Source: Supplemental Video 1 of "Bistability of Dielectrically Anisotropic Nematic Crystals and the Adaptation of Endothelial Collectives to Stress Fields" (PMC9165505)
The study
The authors grow primary human umbilical vein endothelial cells (HUVECs) into monolayers on coated substrates, expose them to fluid flow in a bioreactor, and study cell shape, orientation and polarity, comparing the cells with a physical model of liquid crystals.

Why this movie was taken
It belongs to the description of the starting material, endothelial cultures developing without flow, before any flow experiment. No drug or flow treatment is stated for it. It is a single greyscale panel of wide-field fluorescence; the bright spots are most likely labelled nuclei (the paper tracks nuclei for its migration analysis), but the dye is not given for this movie. Cell borders are not labelled. The printed clock runs from 00:00 to 42:00 h. The frame interval is not stated for this movie (the methods give 20 or 30 min for time-lapses in general). Scale bar 200 µm. The identification rests on the file caption and the long, flow-free recording.

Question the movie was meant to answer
How do cell density and cell movement, individually and relative to neighbours, behave over time in a static endothelial culture?

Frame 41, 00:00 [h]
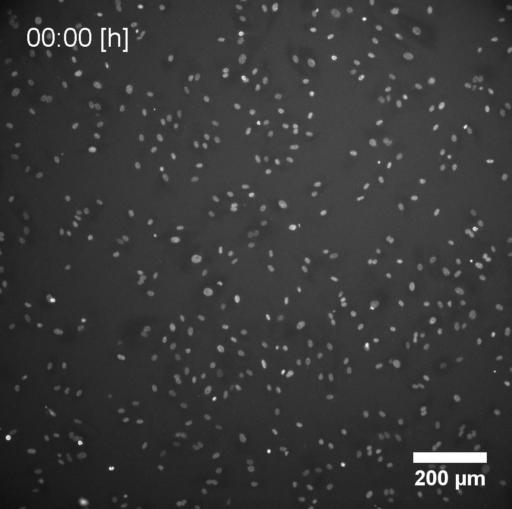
HUVECs, the lining cells of the umbilical vein, form a flat sheet one cell thick. Each cell crawls by pushing out actin-rich lamellipodia and pulling on adhesions to the substrate, while VE-cadherin junctions couple it mechanically to its neighbours. Density sets the balance between the two: in other endothelial cultures, sparse cells roam fairly independently, then divide, make contacts, move in streams, and slow as crowding restrains both migration and the cell cycle. With no flow to impose a direction, any order must come from the cells themselves, and the recording asks how density and motion, alone and relative to neighbours, change together.

The culture starts sparse and uneven. Most signals are separate oval nuclei roughly 15–20 µm long, and I estimate a few hundred per square millimetre, probably below a packed endothelium, with clusters beside nucleus-poor areas. Those areas may be bare substrate or covered by widely spread cells; unlabelled borders leave this open. The long axes of the nuclei point many ways, with no field-wide alignment. Closely paired nuclei could be recent daughters or chance neighbours, and small, very bright spots are probably condensed nuclei of dying or mitotic cells, or debris. Movement cannot be judged from one frame.

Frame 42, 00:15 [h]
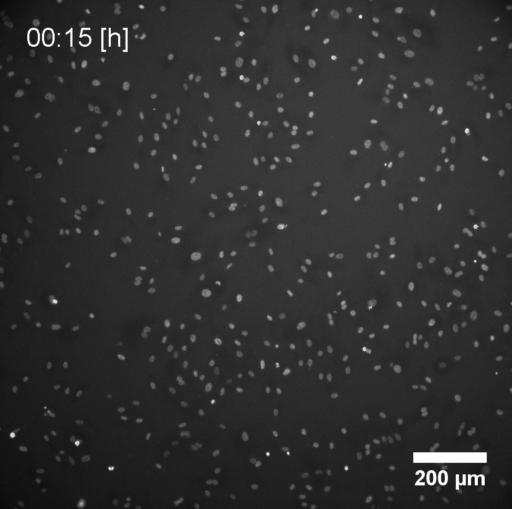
The cells are actively crawling, and each largely on its own path. Over these 15 minutes many nuclei shift by about 5–10 µm and a minority by roughly 15–30 µm, while others, including the two large nuclei near the centre, barely move. Near the middle, one bright nucleus travels about 30 µm sideways while two below it seem to move mainly upward, and nearby pairs stay almost in place. This patchwork argues against stage drift and shows no shared stream, as expected where junctional coupling is weak or patchy. Nuclear displacement is only a proxy for cell migration, since actomyosin and microtubules also reposition the nucleus inside the cell.

Density and its unevenness are essentially unchanged, and I see no unambiguous division. Some close neighbours separate slightly, so at least those pairings are loose. Several very bright spots shift or change shape beside ordinary nuclei, probably condensed or fragmented chromatin or debris carried by cells, but one interval cannot decide.

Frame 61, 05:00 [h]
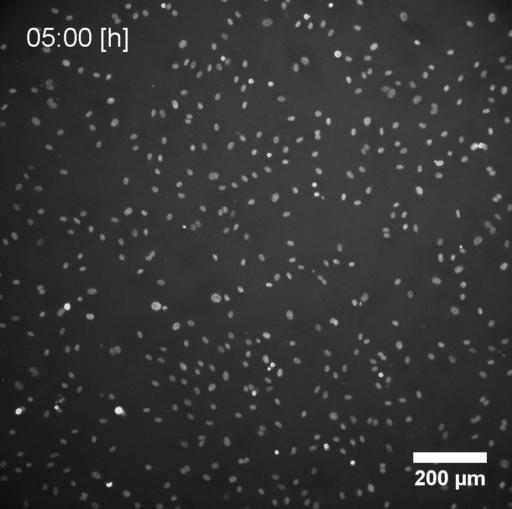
The endothelial cells keep roaming, and their paths persist for hours while neighbours part company. The two large nuclei near the centre, almost still in the first 15 minutes, now show that this was only a pause: one travels about 125 µm downward and the other about 140 µm mostly leftward, each averaging 25–30 µm/h. Such steady courses suggest sustained front–rear polarity, probably with Rac-driven protrusion ahead and myosin contraction behind.

Coupling looks local at most. A loose cluster in the nucleus-poor area beside the centre stays together for hours while shifting and rearranging, perhaps through cadherin contacts, but no field-wide stream appears. Cells redistribute into some sparse areas, yet gaps remain and density changes little.

Near the upper centre, one migrating bright nucleus becomes compact and is followed by two small bright bodies about 25 µm apart. This is the best division candidate so far; chromatin fragmentation in a dying cell remains possible until ordinary daughter nuclei are seen.

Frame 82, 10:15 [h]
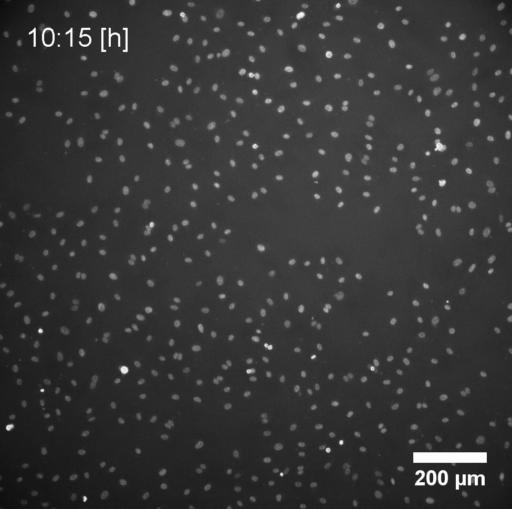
The HUVECs are still redistributing rather than packing. As cells draw away toward denser areas, a nucleus-poor patch opens near the upper left edge, and the gap beside the centre persists and extends downward, while the middle left fills more evenly. Independent crawling can produce such patchiness, although neighbours moving loosely together probably contribute. Speeds remain uneven: a very bright body at lower left shifts about 110 µm upward, roughly 20 µm/h, while one near the top moves only about 25 µm. Cells bordering the gap do not advance together as a closing wound edge would, so widely spread cells may already cover it.

Two divisions are clear. One of the large central nuclei condenses at 05:15, forms a bar-shaped plate at 05:30 and splits by 05:45; its daughters are about 40 µm apart by 06:00 and re-form ordinary nuclei as they crawl away. The upper-centre pair also keeps separating, past 40 µm by 05:15, as two lasting nuclei, so it was a division too; small specks stay with one daughter, perhaps stray chromatin or debris. These few births barely change density, about 265 nuclei/mm², and nuclei show no common orientation. At right, a bright cluster changes shape as it moves over 100 µm, perhaps dying-cell chromatin carried by neighbours.

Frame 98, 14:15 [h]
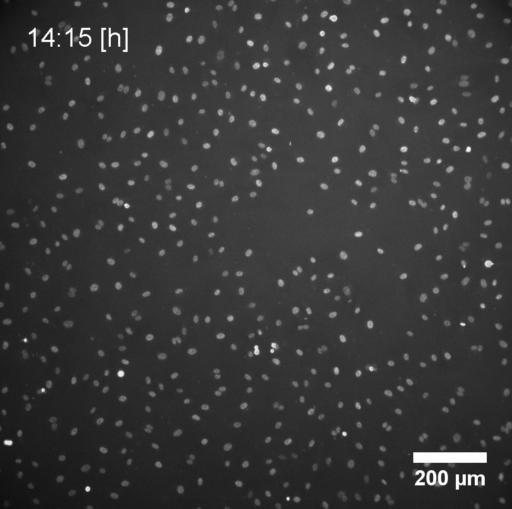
The HUVECs are now moving into the poorest regions one by one, evening out the sheet without visibly packing it. One nucleus from the upper border of the central gap advances about 80 µm into it, roughly 20 µm/h and faster in the first half, while others scatter across its right side; the upper-left patch also partly refills. With no continuous front, reduced crowding or contact-guided turning could explain this, but so could random crawling.

Some pairings are more durable than before: two large, faint nuclei at upper right travel about 80 µm together, either as tightly coupled cells or as one binucleate cell. Divisions continue at a low rate. At right, a nucleus condenses at 11:45, passes through a zigzag and then a bar of chromatin, and parts into two by 12:30; toward the top, another rounds up at 13:00 and becomes a pair about 30 µm apart at 13:15, whose daughters look ordinary and lie nearly 90 µm apart by 14:15. The sheet still holds only about 265 nuclei/mm². In contrast, the brightest lower-left body stays nearly still and unsplit for four hours, much longer than a normal mitosis, so it is probably a dying cell or debris. Nuclear orientations remain mixed.

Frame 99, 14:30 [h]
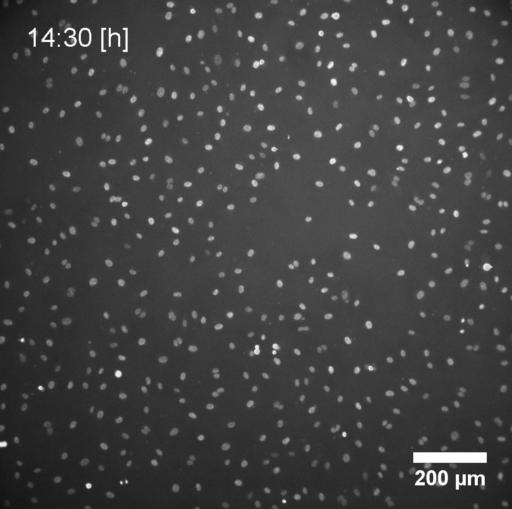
The HUVECs are dividing while they crawl, though too rarely to change density visibly. At right, a bright, bar-shaped body gives way to two compact bodies about 30 µm apart, separated at right angles to the bar. This fits a metaphase plate entering anaphase. Near the lower left edge, a small bright pair about 13 µm apart replaces an oval nucleus; division or fragmentation remains possible, and reaching anaphase from an ordinary-looking nucleus in 15 minutes would be fast.

Nearly all cells appear to step further at once, a median of about 8 µm against a steady 5.5 µm in the preceding intervals, in mixed directions. A simultaneous speed-up of unconnected cells is unlikely, and the whole image also brightens, so the recording probably paused and more time passed than the clock shows. The 20 µm move of the nucleus inside the central gap therefore need not be a faster crawl. Some nuclei on the gap's right side shift toward it and others on its left move in mixed directions, but neither side moves toward it on average, so these steps give no evidence of guidance by free space or of a stream.

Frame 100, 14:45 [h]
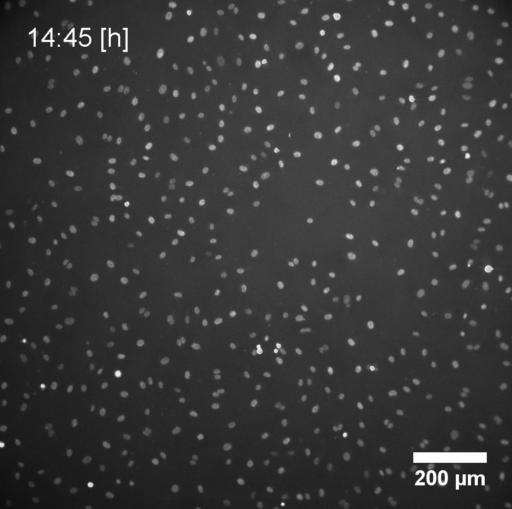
The HUVECs around the central gap show no shared movement toward it. Nuclei left of the gap appear to shift toward it, but most of that common step, about 3 µm, affects the whole field and is stage movement; what remains is small and mixed. On the right, one bordering nucleus advances roughly 10–15 µm while the cell just below retreats by about 10 µm, so neighbours part rather than follow free space together. Step sizes across the sheet are back to about 5 µm in 15 minutes, and the nucleus inside the gap nearly stops. Left of the gap, two adjoining nuclei travel about 15 µm together, as coupled cells or one binucleate cell would.

Division is better supported. The lower-left compact pair separates from about 13 to 36 µm and dims, favouring anaphase–telophase over fragmentation. The clearest dividing pair at right also dims and widens to about 50 µm, consistent with daughters separating and chromatin decondensing. Overall density is unchanged.

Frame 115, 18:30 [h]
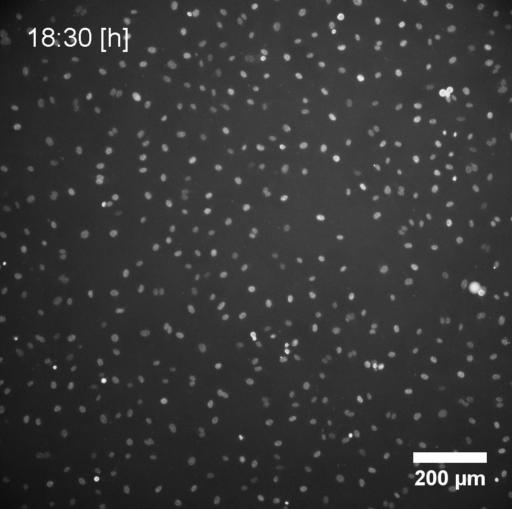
The HUVECs still migrate largely as individuals, and neighbours at the gap now clearly part ways. Of three cells on its right border, two head left into the open area, each covering about 95 µm (roughly 25 µm/h), fastest in the first 45 minutes, while the large nucleus just below goes about 95 µm rightward. Neither a shared stream nor a uniform pull toward free space explains this; weak junctional coupling probably does. The gap shrinks and shifts more than it closes.

Some cells are probably dying as others divide. At upper right, several bright round bodies join one bright spot within about 30 minutes and the clump travels some 90 µm; it holds too much material for one nucleus, so it is probably detached dead cells carried by the sheet. At far right, a blurred body gradually sharpens beside a bright nucleus, perhaps a rounded cell settling from above. The brightest lower-left body remains unsplit, further weakening mitosis. Below the clump, a compact pair about 29 µm apart replaces an oval nucleus, a probable division. Density and mixed nuclear orientation barely change.

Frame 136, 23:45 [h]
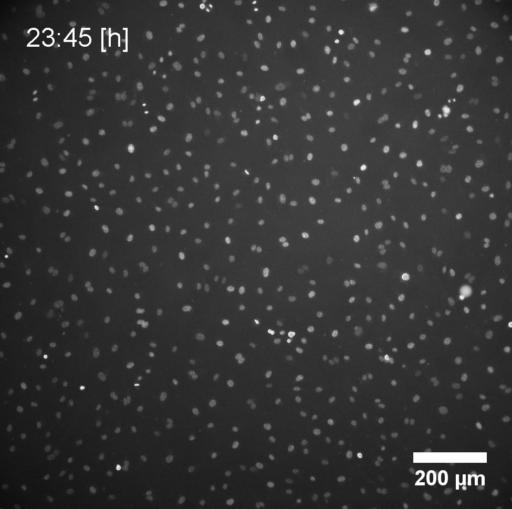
The HUVECs are filling the central gap and dividing more often, so the sheet becomes more even and measurably denser: about 270 nuclei/mm² at 18:30, hardly changed since 12:00, rises to about 314 by 23:45. The two cells that had entered the gap slow from about 25 to 10–13 µm/h. One travels some 50 µm upward, then nearly stalls after 22:00; the other stays almost still until about 20:15, then covers most of its 65 µm. These two do not speak for the sheet: the typical cell still covers about 18 µm in an hour, only slightly less than the roughly 21 µm of the first 12 hours. A gain in neighbours may restrain them a little, but intermittent crawling explains the stalls equally well.

Compact pairs appear repeatedly from 20:15, and at 23:45 several lie about 18–20 µm apart at the top and upper left, while a bar-shaped body at lower left resembles a metaphase plate. Most are probably divisions, and the rise in nuclei supports that.

The upper-right clump condenses, shrinks and ends surrounded by small specks, which supports dead cells breaking up. Nuclei still show no common orientation.

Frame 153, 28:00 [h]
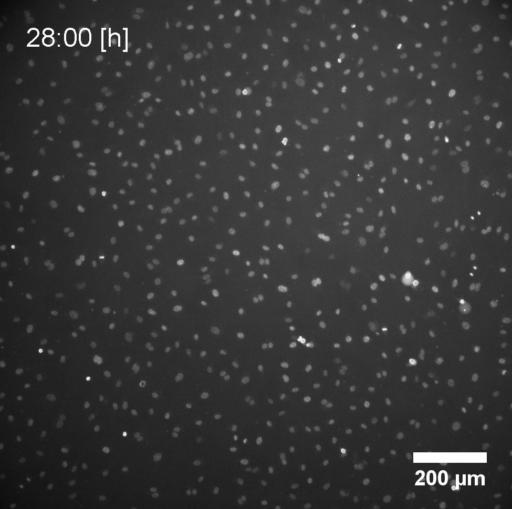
The HUVECs keep crossing and dividing, and crowding has slowed them only slightly: density climbs from about 314 to 330 nuclei/mm², while the typical cell still covers 17–18 µm in an hour. Right of centre, two closely joined nuclear pairs pass in nearly opposite directions: one heads down and right about 135 µm, the other up and left about 140 µm, both averaging over 30 µm/h. The second more than doubles its speed after 26:30. Each pair is a binucleate cell or coupled neighbours, so tight local coupling coexists with little shared direction. The two large upper-right nuclei remain together and travel only about 50 µm.

Compact pairs keep appearing; one low on the right widens from about 10 to 25 µm within 45 minutes, as separating chromatids would. Nuclei are more evenly spread, with only small voids left.

Several bright bodies below centre clump between 26:00 and 26:30, probably dying cells or debris gathered by the moving sheet. A blurred body appears beside another at right and brightens, perhaps a rounded or detached cell. The earlier far-right one yields no ordinary nucleus, which weakens the settling idea.

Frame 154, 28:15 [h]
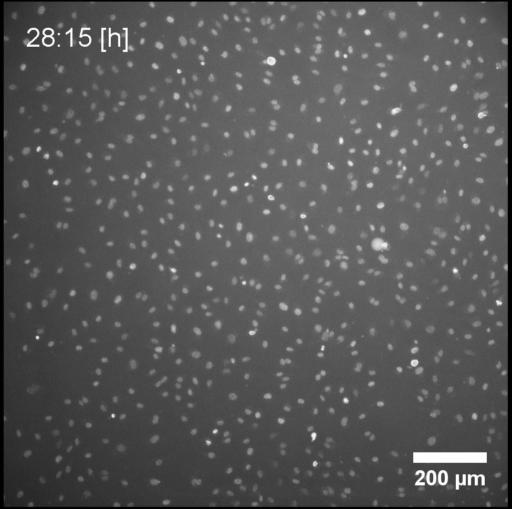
The HUVECs cannot be followed as individuals across this interval, so no migration, division or death can be assigned to it. Nearly the whole arrangement of nuclei is replaced in 15 minutes, whereas these cells have usually moved 5–30 µm in that time. No common shift lines the two patterns up, and background and image borders change too. The recording was probably interrupted, with a repositioned field, an unrecorded gap, or both.

The culture is again a mildly uneven sheet, poorer at lower left, with mixed nuclear orientations and many close pairs, but it is somewhat denser, about 355–360 nuclei/mm² against 330 at 28:00. That step could come from the new field or from divisions during an unrecorded gap, so it does not measure proliferation. A large bright clump right of centre resembles the probable dead-cell aggregate seen about 120 µm away at 28:00, but its surrounding nuclei differ, so its identity is uncertain. Trends in speed or density should not be read straight across this break.

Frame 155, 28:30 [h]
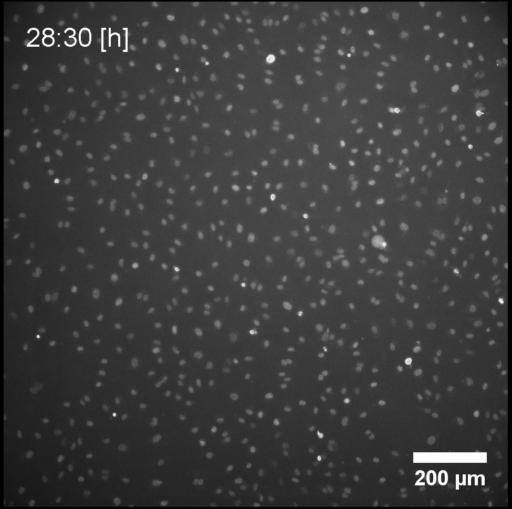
The HUVECs are crawling gradually again: most nuclei can be matched one to one, usually within about 10 µm. That supports reading 28:15 as a one-off break in the recording rather than a burst of migration. Many nuclei share a slight rightward shift of a few micrometres, which may be stage drift, so only larger or opposing steps count as migration.

Neighbours still move unequally. Of two nuclei just above the large bright clump, one advances roughly 15 µm upward while the other moves sideways, as weak coupling allows; several close pairs nearby stay together and almost still.

Some compact bright bodies move farther. One at lower right slips about 15 µm leftward past two nearly fixed nuclei, and two below centre travel about 20 µm, probably dying cells or debris carried by the sheet. Just below the centre, an oval nucleus seems to become compact and brighter despite general dimming, so mitotic condensation or early death is possible. Density and mixed nuclear orientation do not visibly change.

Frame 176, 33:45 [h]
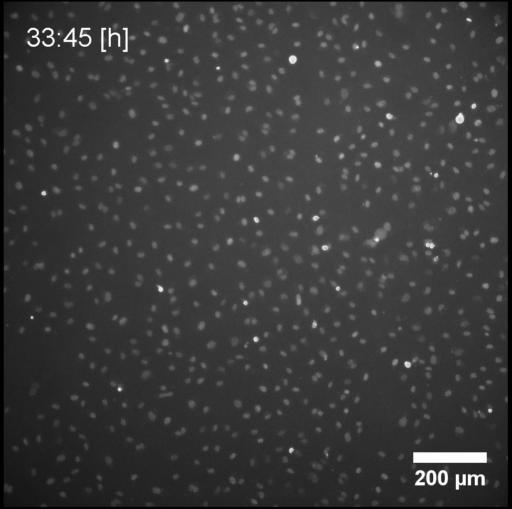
The HUVECs now move at a little over half their earlier pace, and not only in the upper right. The typical cell covers about 11 µm in an hour, in all quarters of the field alike, against 17–21 µm before the break at 28:15; two close nuclear pairs and a large faint nucleus make net moves of only 20–50 µm in five hours. Higher density, now about 365 nuclei/mm², and firmer junctions may restrain them. However, the drop coincides with the change of field, so a different region or the interruption itself could contribute. Neighbours still share little direction, and nuclei remain unaligned.

Division continues. The nucleus that condensed just below the centre splits into two by 28:45. At 31:00 two compact bodies about 20 µm apart appear above the clump and lose their brightness by 32:00, as decondensing daughters would.

Death or debris is more persistent. The clump loosens from a round mass into a blurred, elongated string while staying nearly in place, and a bright pair beside it, present from 30:00, neither separates nor dims over 3.5 hours, arguing against anaphase. At upper right, a bright, tailed body present since 28:30 becomes large and round by 33:00, perhaps a rounded or detached cell.

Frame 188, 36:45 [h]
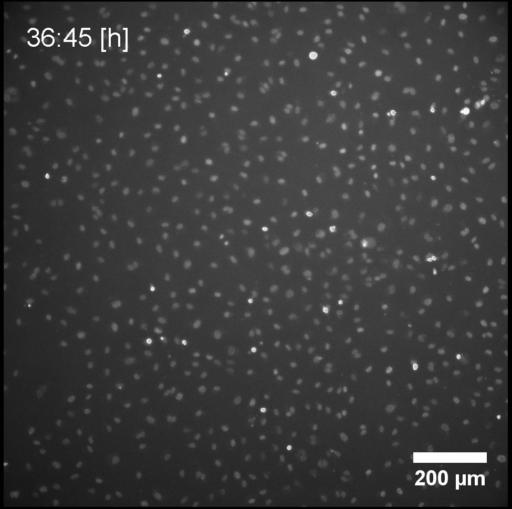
The HUVECs keep to a slow, uneven crawl: the typical cell covers about 10–11 µm in an hour across the field. In the upper right, a bright ordinary nucleus drifts steadily about 25 µm downward, 8–9 µm/h, and a close pair below it hardly moves after 35:15. Such restraint fits crowding or firmer junctions, but crowded neighbourhoods are barely slower than sparse ones, so local packing alone does not set speed. Density hardly changes, at about 370–375 nuclei/mm², and nuclei remain unaligned.

Division continues. In the upper right, an oval nucleus gives way to a small bright bar at 36:15, then to two bodies about 22 µm apart from 36:30, as metaphase to anaphase would.

Death or debris accumulates too. The large round upper-right body never splits and becomes irregular beside bright fragments, favouring a dying or detached cell over mitosis. The blurred string rounds up, while the bright pair beside it remains after more than 6.5 hours. At lower left, two compact bodies separate from about 33 to 95 µm without dimming, with a third between them, suggesting fragments pulled apart by moving cells more than daughters.

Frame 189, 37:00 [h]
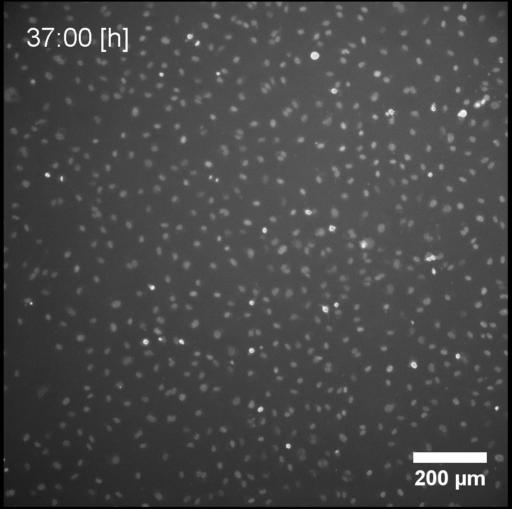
The HUVECs are still dividing while they crawl. Most nuclei shift only a few micrometres in this interval, in the denser upper right as elsewhere. At lower left, a few move about 15 µm toward the sparser border while neighbours barely move, but the nuclei there do not shift toward it clearly on average, so random crawling is enough to explain these steps.

Division gains support. The upper-right daughter pair probably widens from about 23 to 30 µm, and both bodies look like small oval nuclei, as in late mitosis. Left of the upper centre, an oval nucleus gives way to two compact bright bodies about 18 µm apart, probably a new anaphase. At far left, a dim nucleus becomes small and bright beside a persistent bright body; it could be entering mitosis or dying.

The large bright upper-right body moves about 10 µm without splitting. The separated lower-left bodies stay about 95 µm apart, still bright, and shift together, as fragments carried by the sheet would. Density and mixed orientation do not visibly change.

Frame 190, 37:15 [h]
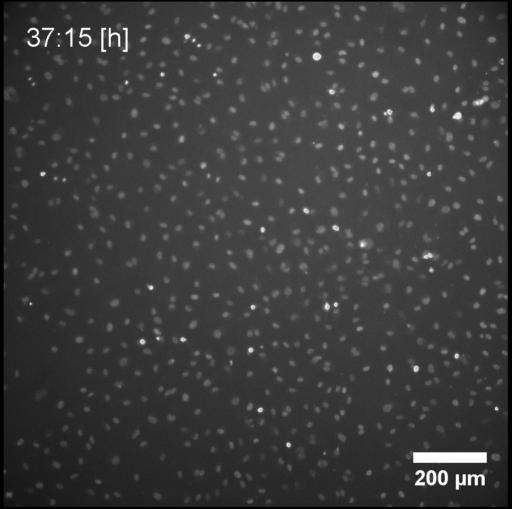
The HUVECs are still adding nuclei by division, and several mitoses progress at once in the left half of the sheet. The far-left nucleus that had become small and bright gives way to two compact bodies about 23 µm apart, so mitosis now fits better than death. The pair left of the upper centre widens from about 18 to 26 µm and dims, as separating, decondensing daughters would. Near the top and upper left edge, two single compact bodies each give way to pairs roughly 15–17 µm apart, probably new anaphases. Such divisions could raise density, but it stays near 370 nuclei/mm².

Migration stays uneven: a few lower-left cells again move about 15 µm toward the sparse border while neighbours hardly move. Once the small shared shift of the field is allowed for, the nuclei there show no average movement toward the border, so this does not support guidance by free space.

The two bright lower-left bodies part further, from about 95 to 110 µm, correcting the impression that they shift together. The large upper-right body grows a lobe without dividing, consistent with a dying cell.

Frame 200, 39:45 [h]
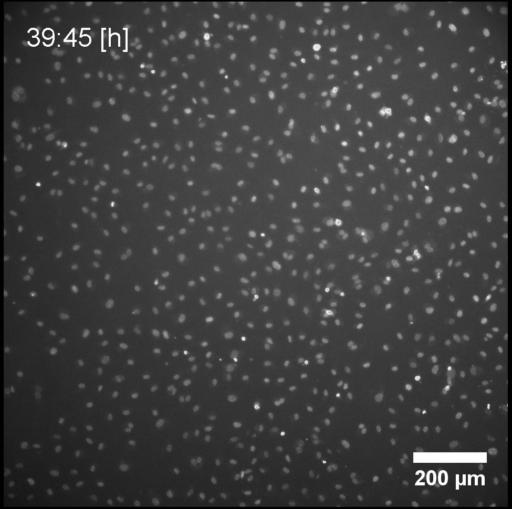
The HUVECs at right keep dividing while probable dead cells nearby fall apart. Toward the top, one nucleus is single and compact at 39:00 and a pair about 16 µm apart at 39:15; two ordinary-looking nuclei roughly 35 µm apart at 39:45 are probably the daughters. At left, a new short bright bar may be a metaphase plate. By contrast, the large lobed upper-right body shrinks and dims, mostly after 38:30, leaving faint fragments without ever dividing, which supports cell death.

Migration remains slow and uneven, with the typical cell covering about 11 µm in an hour. A bright nucleus near the centre climbs about 60 µm, roughly 25 µm/h, while a close pair farther right and a large nucleus above it move only 10–15 µm, so the general slowdown leaves individual cells free to travel. The large round body near the top drifts down, then back past its start, more like loosely attached material than a persistently polarised cell.

The sheet looks fuller because nuclei become sharper and brighter from about 39:00; their number barely rises, from about 370 to 378/mm². Visible mitoses with so little net gain suggest that losses or cells leaving the field nearly balance births. Nuclear orientations stay mixed.

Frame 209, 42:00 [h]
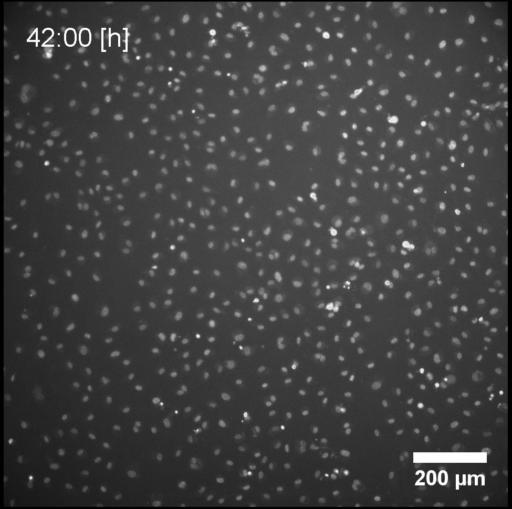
The HUVECs end the recording still motile and without common orientation, in a sheet no denser than at 39:45, about 375–380 nuclei/mm². Movement stays slow on the whole, about 11 µm in an hour for the typical cell, and intermittent: near the top right, a bright body travels about 50 µm rightward by 41:00, then slows, while a bright nucleus below it drifts only about 20 µm downward. Nucleus-poor patches right of the upper centre and at left persist; no shared front advances into them. Low speed throughout the sheet fits a crowded, more restrained monolayer, while neighbours still follow mostly separate paths rather than a collective flow.

Death or debris remains conspicuous. Right of centre, an irregular body rounds into a brighter clump while moving about 35 µm up and left, probably condensed dead-cell material carried by neighbours. Below it, a persistent bright body ends as a cluster of specks, which favours fragmentation over mitosis. The large round body near the top moves about 40 µm, mostly before 41:00, still unsplit. With the number of nuclei level, such losses, or cells leaving the field, probably offset any remaining division.

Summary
HUVECs crawl on their substrate while junctions couple them to neighbours; division adds cells and death removes them. The culture starts sparse and clumped, about 245 nuclei/mm², with mixed nuclear orientations. From 00:15 cells move mostly on their own paths; the typical cell covers about 21 µm in an hour, with stop-and-go episodes. Crawling redistributes the sheet: a central gap persists around 10:15, is entered by individual cells from 14:15, and is largely filled by 23:45–28:00. Density is nearly level at about 270/mm² until 19:00, then climbs to 330 by 28:00 as divisions become frequent. Plates and separating pairs mark divisions from 04:45 onward, clearly at 05:15–06:00, 14:15–14:45 and 36:15–37:15. Bright, unsplit clumps, one fragmenting by 23:45, are probably dead cells. At 28:15 the whole arrangement changes, so earlier cells cannot be followed further; at 14:30 the recording probably also paused briefly. After 28:15 cells are denser, about 360/mm², levelling off near 375–380, and move only about 11 µm in an hour. At 42:00 some nucleus-poor patches remain and no field-wide alignment is visible.

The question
Density rises by about half, in one main step from 19:00 to about 30:00, then reaches a plateau although mitoses are still seen. Individual speed falls overall as density rises: about 21 µm/h in the first 12 hours, 17–18 by 28:00, about 11 from 28:30 on, in all parts of the field. The modest early decline was recorded continuously; the large drop falls on the break, so a different field or the interruption may share in it. Within any one frame, crowded neighbourhoods are barely slower than sparse ones, so maturing junctions or a change in the whole culture may matter more than local packing. Relative to neighbours, cells share little direction at any time: coordination is clear only in touching pairs and weak beyond about 25 µm. Other HUVEC sheets on flat surfaces likewise show only local domains of coordinated movement (PMC9120158). Repeats without a break, with labelled junctions, would separate density from time in culture.

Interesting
1. Closely paired nuclei travel together for hours, including two pairs passing oppositely at 23:45–28:00. They could be binucleate cells, perhaps from failed cytokinesis, or tightly coupled neighbours. I am confident of the joint movement, not the cause. VE-cadherin and membrane labels with live imaging would separate these possibilities.

2. Bright bodies join, travel and fragment without dividing (upper right, 14:15–23:45; large lobed body, 36:45–39:45). The sheet may be collecting dead cells on its surface or extruding them, and such losses could help hold density level after about 34:00. Death is fairly likely; extrusion or engulfment is a guess. A caspase reporter, a membrane-impermeant dye and z-stacks would test it.

3. Single cells alternate between near-stalls and faster runs, as in the gap cell that stays almost still until 20:15 and then covers about 65 µm by 23:45. This could reflect cycles of polarity or brief contact inhibition. I am fairly sure of the pauses, not their trigger. Imaging Rac activity, the Golgi and junctions together, then weakening VE-cadherin, would show whether neighbour contact precedes stalling.

